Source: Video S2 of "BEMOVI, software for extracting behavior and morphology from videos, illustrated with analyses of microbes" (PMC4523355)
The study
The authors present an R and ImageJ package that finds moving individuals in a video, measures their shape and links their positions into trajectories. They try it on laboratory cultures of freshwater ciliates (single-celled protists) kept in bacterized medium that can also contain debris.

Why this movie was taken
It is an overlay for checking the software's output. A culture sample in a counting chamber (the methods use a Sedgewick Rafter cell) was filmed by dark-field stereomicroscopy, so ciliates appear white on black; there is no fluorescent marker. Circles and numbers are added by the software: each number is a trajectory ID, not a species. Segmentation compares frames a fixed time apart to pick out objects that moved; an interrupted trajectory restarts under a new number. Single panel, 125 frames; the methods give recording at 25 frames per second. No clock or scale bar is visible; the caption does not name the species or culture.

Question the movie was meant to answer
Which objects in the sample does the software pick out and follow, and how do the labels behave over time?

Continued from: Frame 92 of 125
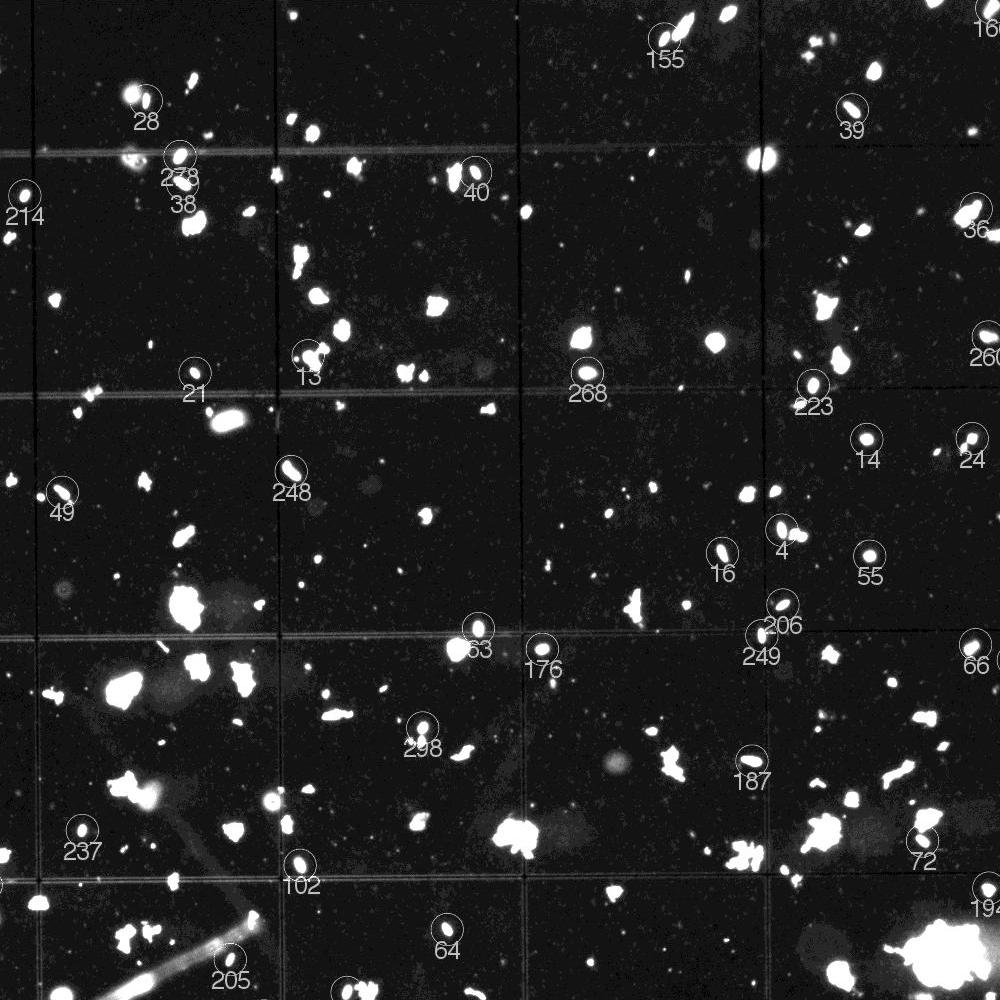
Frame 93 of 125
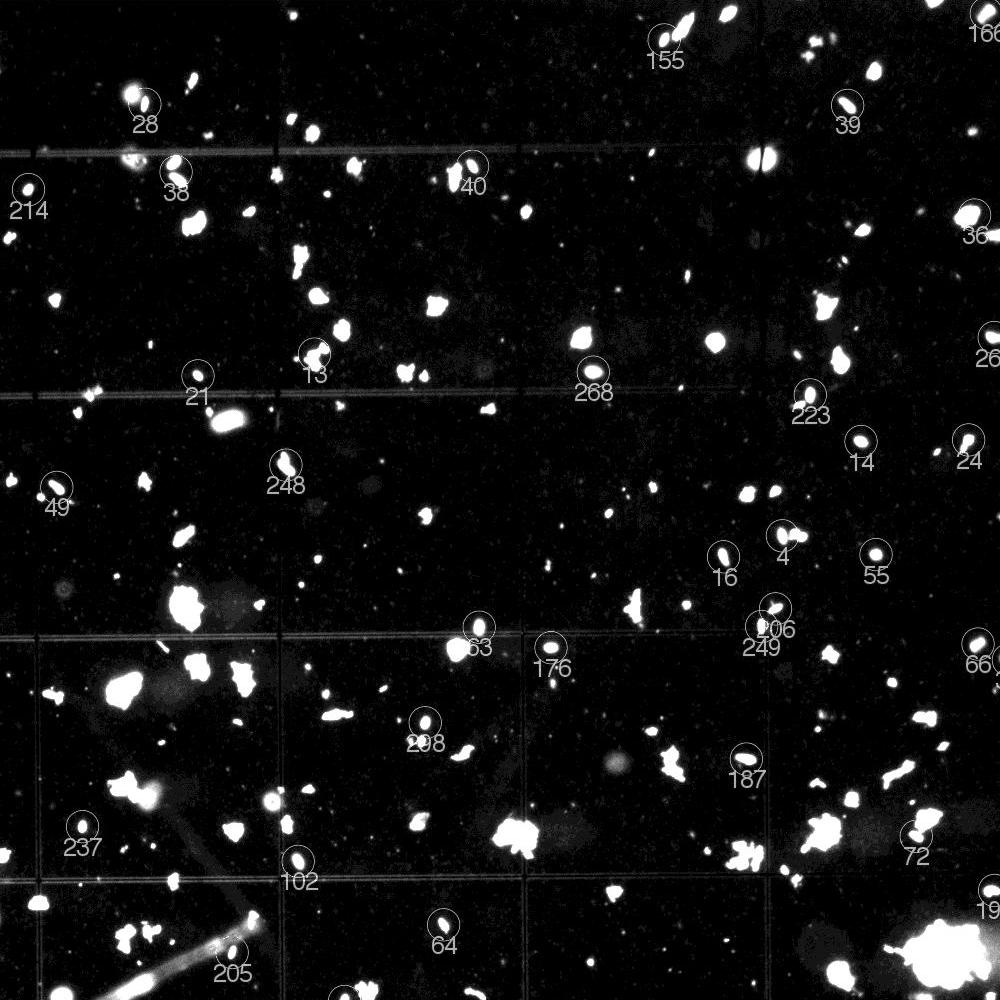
Most ciliates simply keep swimming over this 0.04 s, but cell 14, one of the two that had been barely advancing, now shows clear thrust. It gains about 6 pixels, or 0.6 mm/s on a 1 mm grid, so its slow phase was probably a pause or a tilt through depth. Cell 24 moves less, about 4 pixels, and its longer outline includes a small particle it is running onto, so it has not itself elongated.

Cells 206 and 249 converge at about 0.9 mm/s each, and neither slows or swings away yet. Cell 55 holds its new heading away from 206's path, but that does not tell us what caused its turn.

Label 278 disappears because its cell has come close to 38: one circle now lies between two distinguishable bodies, so this is a tracking merger, not a stop. The two cells under 248 still advance together, but their outline has changed shape, which fits sliding past one another better than firm attachment. Cell 63 still creeps.

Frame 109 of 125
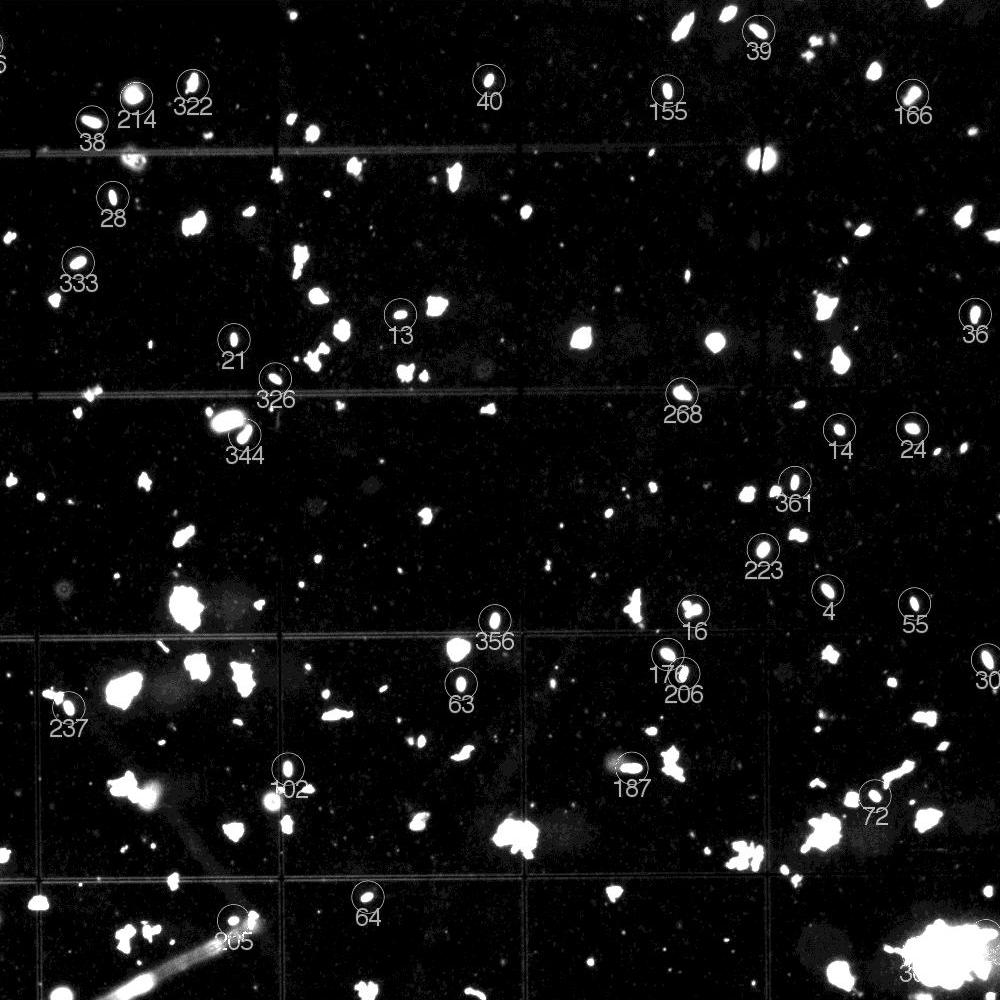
Several ciliates redirect themselves with nothing visibly touching them, so turning looks at least partly spontaneous. Cell 55 slows to about 0.2 mm/s (1 mm grid), then swings nearly a right angle and leaves at about 0.8 mm/s in open water. Cell 206 also slows and bends before 176 reaches it. A shift in ciliary beat would explain both turns; neither cell visibly backs up.

Cell 14 moved briefly, then stalled again, so the thrust I reported had not ended its slow phase. Cell 24 clears its particle and speeds up late.

Meetings remain passages. Cell 249 crosses 206, becomes 330, passes 4, then merges with oncoming 223 and emerges as 361; both continue near 1 mm/s. The pair under 248 has separated, ruling out stable pairing. Its small member crosses 21 near the large body, and their smooth paths show it leaving upward as "21" while the real 21 goes on as 326.

Creeping 63 drifts back over the round body as the cell labelled 298 arrives. Two cells leave on opposite sides, "63" and 356, so 63 probably doubled back, though their merger hides identities.

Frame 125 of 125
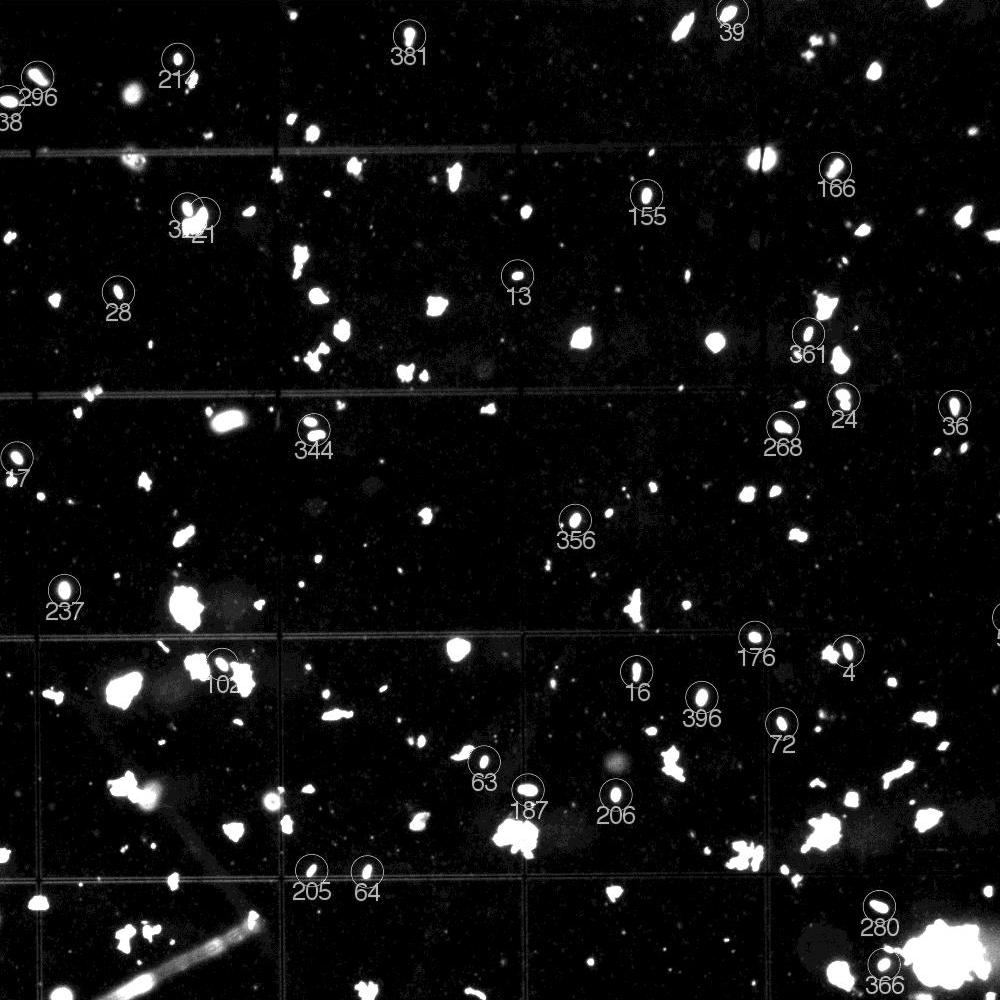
The ciliates keep swimming to the last frame, and slow phases again prove temporary. Cell 63, long creeping, runs off at about 0.8 mm/s (1 mm grid), then slows, turns sharply and speeds up again. Cell 24 makes about 0.6 mm/s until it meets cell 14, which still creeps; two bodies share number 24, so losing 14 is a merger.

Cell 72 curves from crosswise to upward while holding about 0.75 mm/s, probably through uneven ciliary thrust. Cells 64 and 214 instead halt in open water and double back, 64 swinging its axis some 140°, so no visible obstacle prompted them.

Cells 223 and 176 cross without rebound, 223 continuing as 396. Cells 326 and 344 draw together and move side by side, too briefly to call pairing; 344 is clearly the larger, so chance or different species is more likely than mating. Cells 13, 16, 205 and 214 clear stationary bodies, which stay put. Those could still be debris or resting cells: motion identifies swimmers, but stillness does not prove lifelessness. The cell now numbered 21 and cell 322 reach one clump as the movie ends, outcome unknown.

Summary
This is a sample of free-swimming ciliates moving among stationary bodies. In ciliates generally, coordinated ciliary beating provides thrust, while uneven or reversed beating redirects the cell. Within 0.12 s (frame 4), neighbours advanced along their own long axes in opposite directions while debris stayed put, which means self-propulsion rather than flow. Most cells cruised throughout the 5 s at about 0.7 mm/s, the fastest near 1.25 mm/s if the grid is 1 mm. They come in two apparent sizes, roughly 65 and 90 µm long.

Turns took two forms. Some cells curved without losing speed, as 59 did around 2 s and 72 did late. Others slowed and doubled back with a wide swing of the axis: 21 did so three times by 2.3 s, 13 at about 2 s, 28 and 55 twice each, and 64 and 214 late. Cell 268 pivoted in one sense through nearly a full circle at about 2.6–3.2 s before swimming off. Slow phases usually ended in renewed swimming, although 14 was still creeping at the end. Meetings with debris or other cells were mostly passages, probably often at different depths. No feeding, division or stable pairing was shown.

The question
The movie answers this partly. The software mainly picks out swimming ciliates: more than nine in ten positions of visibly moving cells carry a circle, while most debris stays unlabelled. It also briefly labels stationary bodies, usually about a third of a second before a swimmer reaches them (156, 195, 233, 298), as a fixed-lag frame comparison could produce. Some numbers persist, but crossings merge them (67 in frame 40, 52 in frame 80, 24 in frame 125), restart them (59 became 243) or swap them (14 and 22, 67 and 77, 63 and 67, late 21). Size confirms some swaps. In the companion two-species overlay, the colour follows the number, so one large cell is coded as the small species while numbered 63 and as the large one once numbered 67. Label counts therefore are not cell counts, and a persistent number does not guarantee one cell. Missed resting cells, species names and true error rates cannot be judged without independent annotation.

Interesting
1. At least a dozen times, cells doubled back, mostly in open water. Spontaneous avoiding reactions, known in Paramecium (PMC10206458), would explain this; 28 retreated before its axis swung. Tilting in depth could mimic some cases. I am confident of the reversals of course, less so of ciliary reversal. High-speed imaging of cilia with 3D tracking, with and without external calcium, would test it.

2. Swimmers seldom visibly recoiled at debris or at each other. They may be passing at different depths, or tolerating contact: Paramecium reacts to only about a tenth of pillar contacts, often with a delay (PMC10206458). The crossing under 52 (frames 74–80) favours depth separation. Filming in a chamber about one cell deep, or touching cells with a microprobe, would separate these.

3. Large and small ovals had similar median speeds, yet individuals ranged from creeping to over 1 mm/s. Size, and hence species, does not by itself explain the spread; transient states, nutrition or swimming out of plane could. Slow cells often sped up, favouring transient states. Longer 3D tracks of identified single-species cultures, fed and starved, would test it.

